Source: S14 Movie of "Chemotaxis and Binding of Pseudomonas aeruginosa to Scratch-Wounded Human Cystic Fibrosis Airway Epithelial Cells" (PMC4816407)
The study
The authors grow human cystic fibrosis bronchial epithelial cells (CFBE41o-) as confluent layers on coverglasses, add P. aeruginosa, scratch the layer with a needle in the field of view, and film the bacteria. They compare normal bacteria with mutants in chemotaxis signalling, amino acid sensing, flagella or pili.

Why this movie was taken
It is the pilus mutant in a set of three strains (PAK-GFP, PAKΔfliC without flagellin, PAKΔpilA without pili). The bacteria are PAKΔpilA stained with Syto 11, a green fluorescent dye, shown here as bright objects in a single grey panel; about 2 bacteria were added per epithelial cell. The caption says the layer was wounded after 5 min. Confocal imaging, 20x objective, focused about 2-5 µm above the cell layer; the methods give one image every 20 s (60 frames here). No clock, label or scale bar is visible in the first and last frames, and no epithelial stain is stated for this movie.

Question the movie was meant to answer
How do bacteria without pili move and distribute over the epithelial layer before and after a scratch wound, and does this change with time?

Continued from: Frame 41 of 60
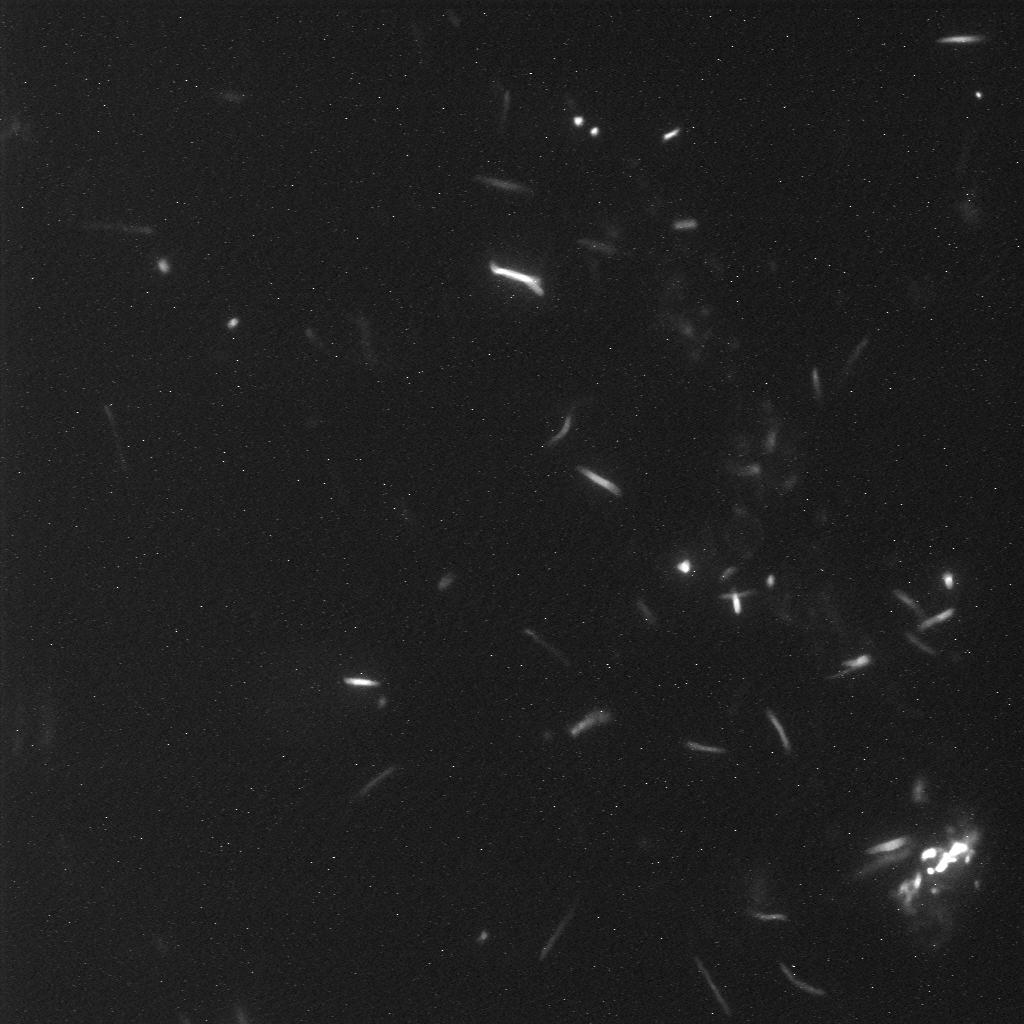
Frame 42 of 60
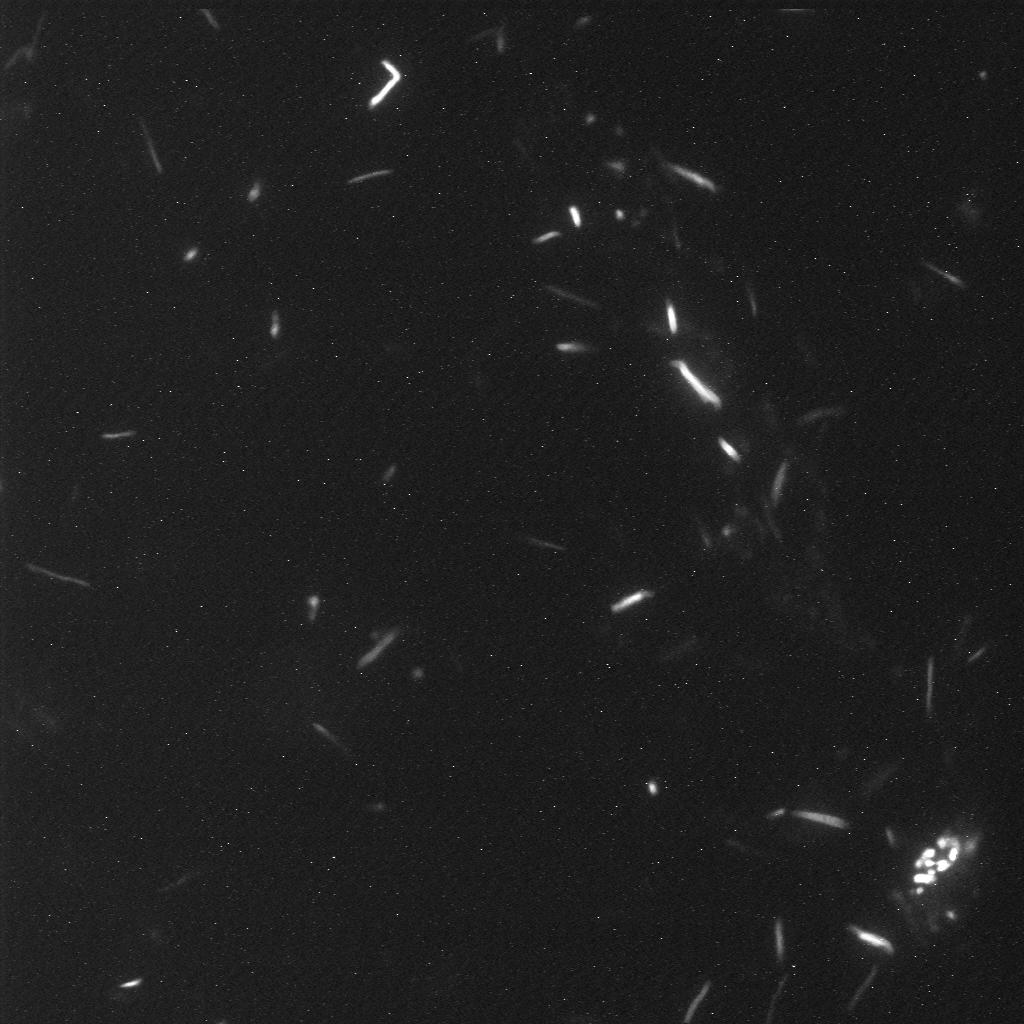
The pilus mutants at the edge hotspot have spread from a chain into an open ring, with about nine compact bodies around a darker gap. Three bodies sit almost where similar ones were 20 s earlier, so some bacteria may be staying put while neighbours rearrange, although exchange cannot be excluded. The ring could mean bacteria are gathered around the rim of a damaged or rounded cell, but that is a guess from one frame. Most of the haze and the blurred clump beside the chain have faded, so these were probably mobile or out-of-focus bacteria.

Along the diagonal, bright bacteria line up again, and three lie in a row roughly parallel to it. This return partly restores support for a strip of damaged epithelium, though these bacteria were not there 20 s ago and are probably visitors. The faint rounded outline near the second patch is still in place, with a small bright body on it, so a stationary, dyed epithelial cell remains the likelier reading.

The second patch has few swimmers directly around that outline. Swimmers on the far side remain scattered, including one sharply bent track, probably a reversal.

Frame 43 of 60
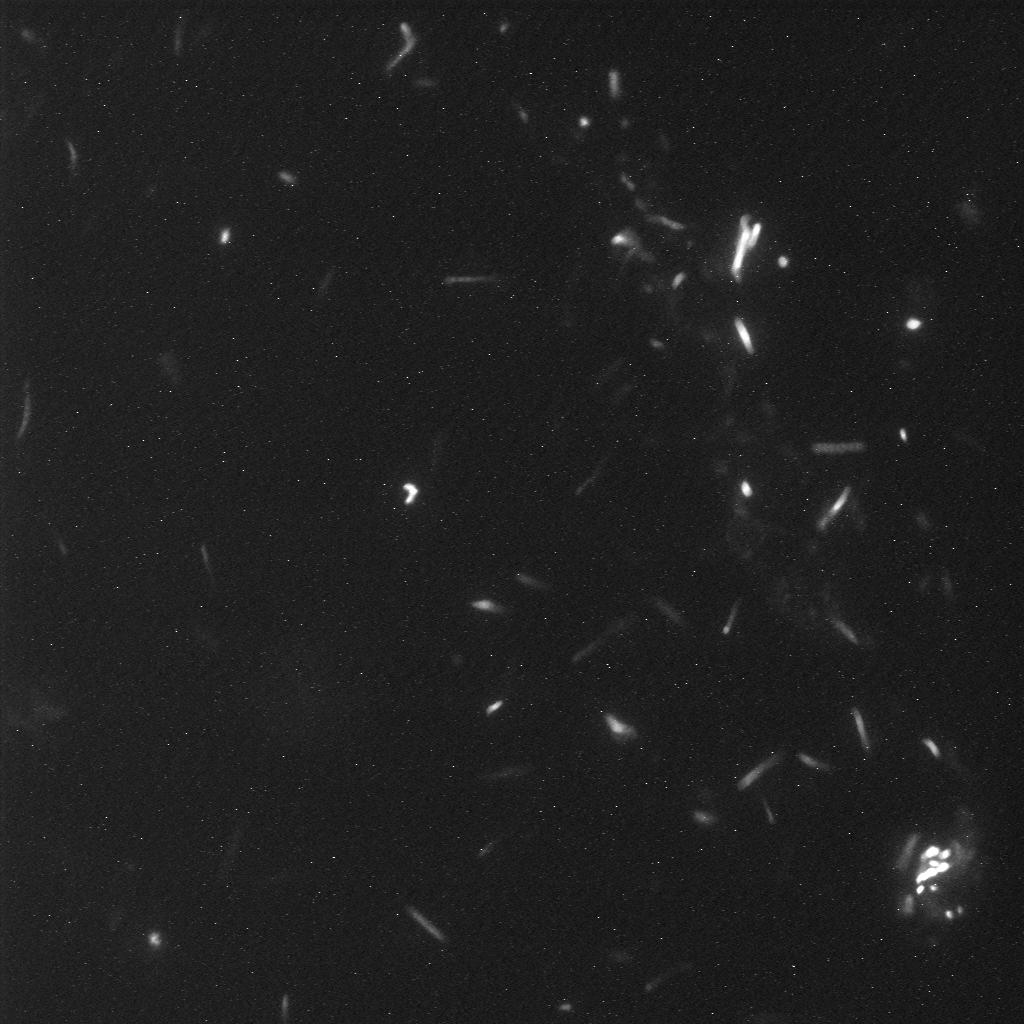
The pilus mutants at the edge hotspot close up again, and the open ring does not last. Its far rim clears, and several bodies now merge into a slanting band across the former gap. My idea of bacteria gathered around the rim of a damaged cell is therefore weakened; the ring was probably a chance arrangement in a shifting crowd. Two small bodies at the crowd's near margin lie almost where they were 20 s ago, so some bacteria may be held there without pili, although replacement is possible. Two broad, blurred streaks beside the crowd are probably swimmers outside best focus.

Along the diagonal, the row of three has gone and different bacteria occupy it, including a bright V-shaped track, probably a reversal or two crossing cells. This repeated turnover at one place fits swimmers revisiting an attractant source, probably damaged epithelium, without settling. Several short streaks also return to the approach between the second patch and the hotspot, while the far side stays sparse.

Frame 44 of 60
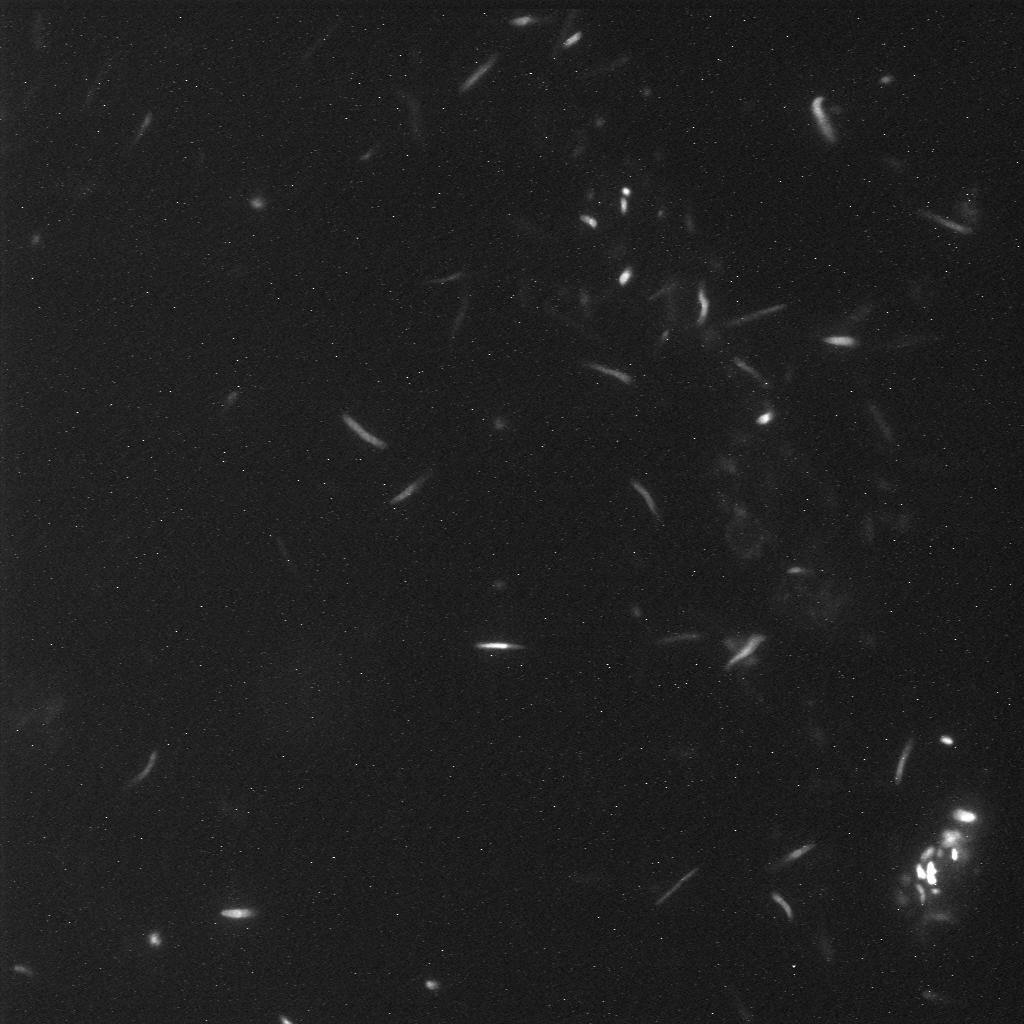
The pilus mutants at the edge hotspot loosen and spread into a longer, slanting group. The merged band breaks into separate short rods, and a bright body and a blurred clump now extend the group past its former end. The hotspot's signal has fallen to about half of its peak two minutes earlier, so losses now outpace arrivals. One small body at the near margin has barely moved, so a few bacteria may be held while most neighbours shift or exchange. This still fits retention near a source, probably leaking cells, without firm pilus-based attachment.

Along the diagonal, the bright V-shaped track is gone and a few compact bodies and bent streaks replace it, as expected of revisiting swimmers. The faint rounded outlines there look clearer, and the main one has kept its place for over two minutes while bacteria came and went. Such stationary outlines fit damaged epithelial cells taking up Syto 11, with passing swimmers and small focus changes probably altering their visibility.

The approach to the hotspot has thinned. On the sparse far side, one compact spot stays exactly in place, either a held bacterium or debris.

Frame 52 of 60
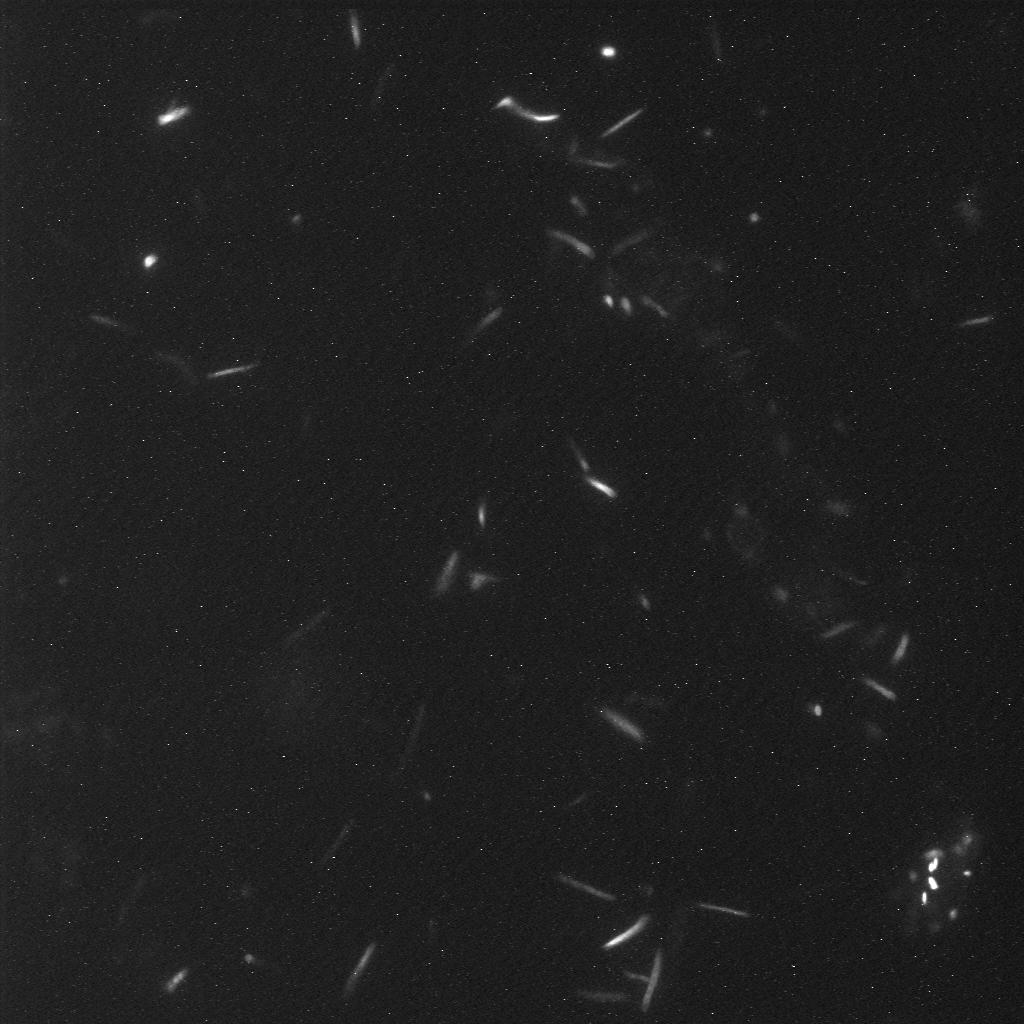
The pilus mutants' gathering at the edge hotspot is shrinking, though it has not dispersed. It stays crowded for the first 20 s, then thins gradually over about two minutes to a few separate bright rods and some dim, blurred bodies, with about a fifth of its peak signal. Losses exceed arrivals, perhaps because the attractant, probably leaking from damaged cells, is fading. Lack of pili need not be the reason: in the paper's PAK-GFP movie, bacteria with pili also leave their densest gathering within minutes. Some bacteria may instead have sunk below focus.

Along the diagonal, swimmers visit in brief bouts. They crowd around the main rounded outline early, clear within about 40 s, and later bunch farther up the strip, leaving a few short rods and streaks. The outline keeps its place throughout while bacteria come and go, strengthening the dyed, damaged epithelial cell reading; similar dim patches mark the rest of the strip.

Swimmers have partly refilled the formerly sparse side, but the strip still holds about four times their density elsewhere outside the hotspot. Attraction to the strip has therefore not clearly weakened.

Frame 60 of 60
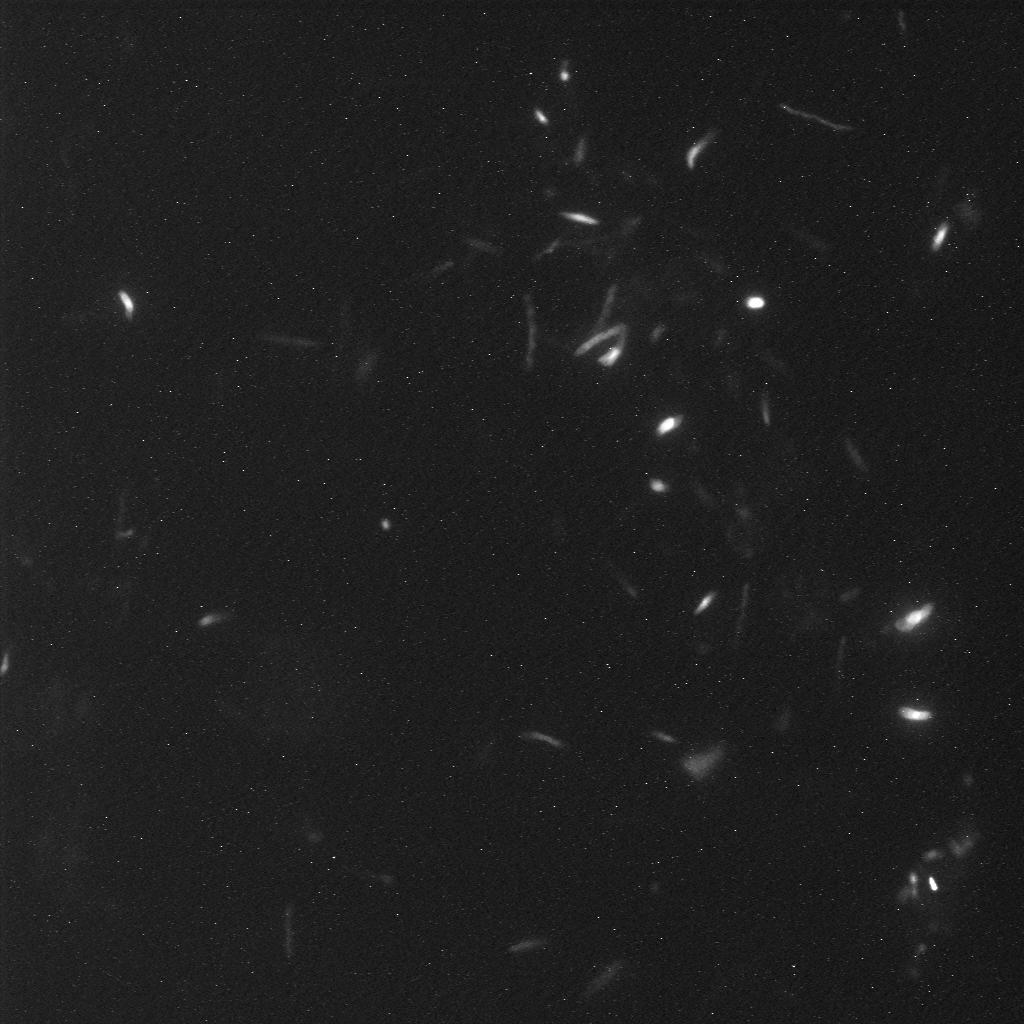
The pilus mutants' edge hotspot keeps losing cells: its several bright rods fall to one or two within about a minute, with only a brief partial refill later, and its signal ends near a tenth of its peak. One rod keeps its place and angle through the interval, so at least one bacterium was probably held without pili, perhaps by its flagellum or another adhesin. In other work, P. aeruginosa flagella bind heparan sulfate on the basolateral side of airway cells (PMC3320588), which a wound could expose. The dim bodies beside the rod also stay in place and may be bacteria below focus or stained cell material.

Along the diagonal, swimmers still arrive in bouts. They briefly ring the stationary outline, then leave it nearly bare, which supports attraction without capture. One very bright body instead drifts across the upper strip toward its outer side, slowing and changing its apparent shape, probably a tumbling cell or clump.

The strip still holds nearly four times the density found elsewhere, so the hotspot's decline is local: its source may have run down or its loosely held bacteria left. Overall, scattered roaming gave way to local, mostly reversible gathering, probably through flagella and chemotaxis, though the wound was never seen directly.

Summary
PAKΔpilA has no type IV pili but should keep its polar flagellum and chemotaxis machinery, so it can swim over the airway epithelium but not twitch along it. From 0 to about 8 min, sparse swimmers crossed the plane in varied directions, while compact, probably non-swimming bodies drifted together on slow flow. Between 7 min 20 s and 7 min 40 s the drift broke up, a stationary haze on the layer vanished and new faint outlines appeared, which probably marks the scratch. More swimmers appeared from about 8 min 20 s, and by 9 min 20 s they crowded one side of the layer around those outlines. Tracks pointed in all directions and some were V-shaped, as expected of swimmers that reverse, probably held near damaged cells by leaking nutrients. From 9 min 40 s bacteria concentrated at one edge hotspot. Its signal peaked near 12 min 20 s while its members kept rearranging, halved by 14 min 20 s and was about a fifth of its peak by 17 min. Swimmers also kept visiting a diagonal strip of stationary outlines, probably dyed damaged cells. At 19 min 40 s one or two bright rods remained in the hotspot, while the strip still drew swimmers.

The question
The movie answers the question largely. Bacteria without pili swim, and they change from sparse roaming (frames 1-25, 0-8 min) to local gathering (frames 29-30, 9 min 20 s-9 min 40 s), so pili are not needed to accumulate. The gathering changes with time: a dense, loosely held crowd peaks (frames 35-40), then shrinks (frames 44-60), while visits to the strip continue at about four times the density elsewhere. The companion movies support a wound response. PAK-GFP, with pili, gathers over a similar 1-2 min after its layer changes and also thins later, whereas bacteria without flagellin, chemotaxis signalling or the amino acid receptors do not gather at their wounds. Scratching and flow alone therefore do not explain the crowd. What the movie cannot show is the wound edge, and the scratch time of about 7 min 40 s is inferred, not the 5 min stated. Focus and bacterial density could differ between the movies.

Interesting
1. The hotspot persists for minutes while most of its bacteria rearrange every 20 s, and one rod keeps its place and angle for about 3 min. PAK-GFP gatherings exchange members at least as freely, so pili do not seem to decide retention. Flagella can bind heparan sulfate on basolateral airway surfaces (PMC3320588), which a wound could expose. I am moderately confident of loose retention and unsure of the mechanism. Faster imaging with tracking, gentle washing and removal of heparan sulfate from the wounded layer would test it.

2. The hotspot collapses while the strip still attracts visitors, and in the PAK-GFP movie one gathering also fades much faster than another. Attractant sources may run down at different rates, or held cells may sink below focus. I have low to moderate confidence in the first. Z-stacks, a dead-cell dye and local amino acid release would separate them.

3. Swimmers surround a stationary outline along the strip, then leave it nearly bare, in repeated bouts. Single damaged cells may leak in pulses, or visits may cluster by chance. I have low confidence in pulsing. Imaging epithelial permeability alongside fast bacterial tracking, with a chemotaxis mutant as control, would test it.

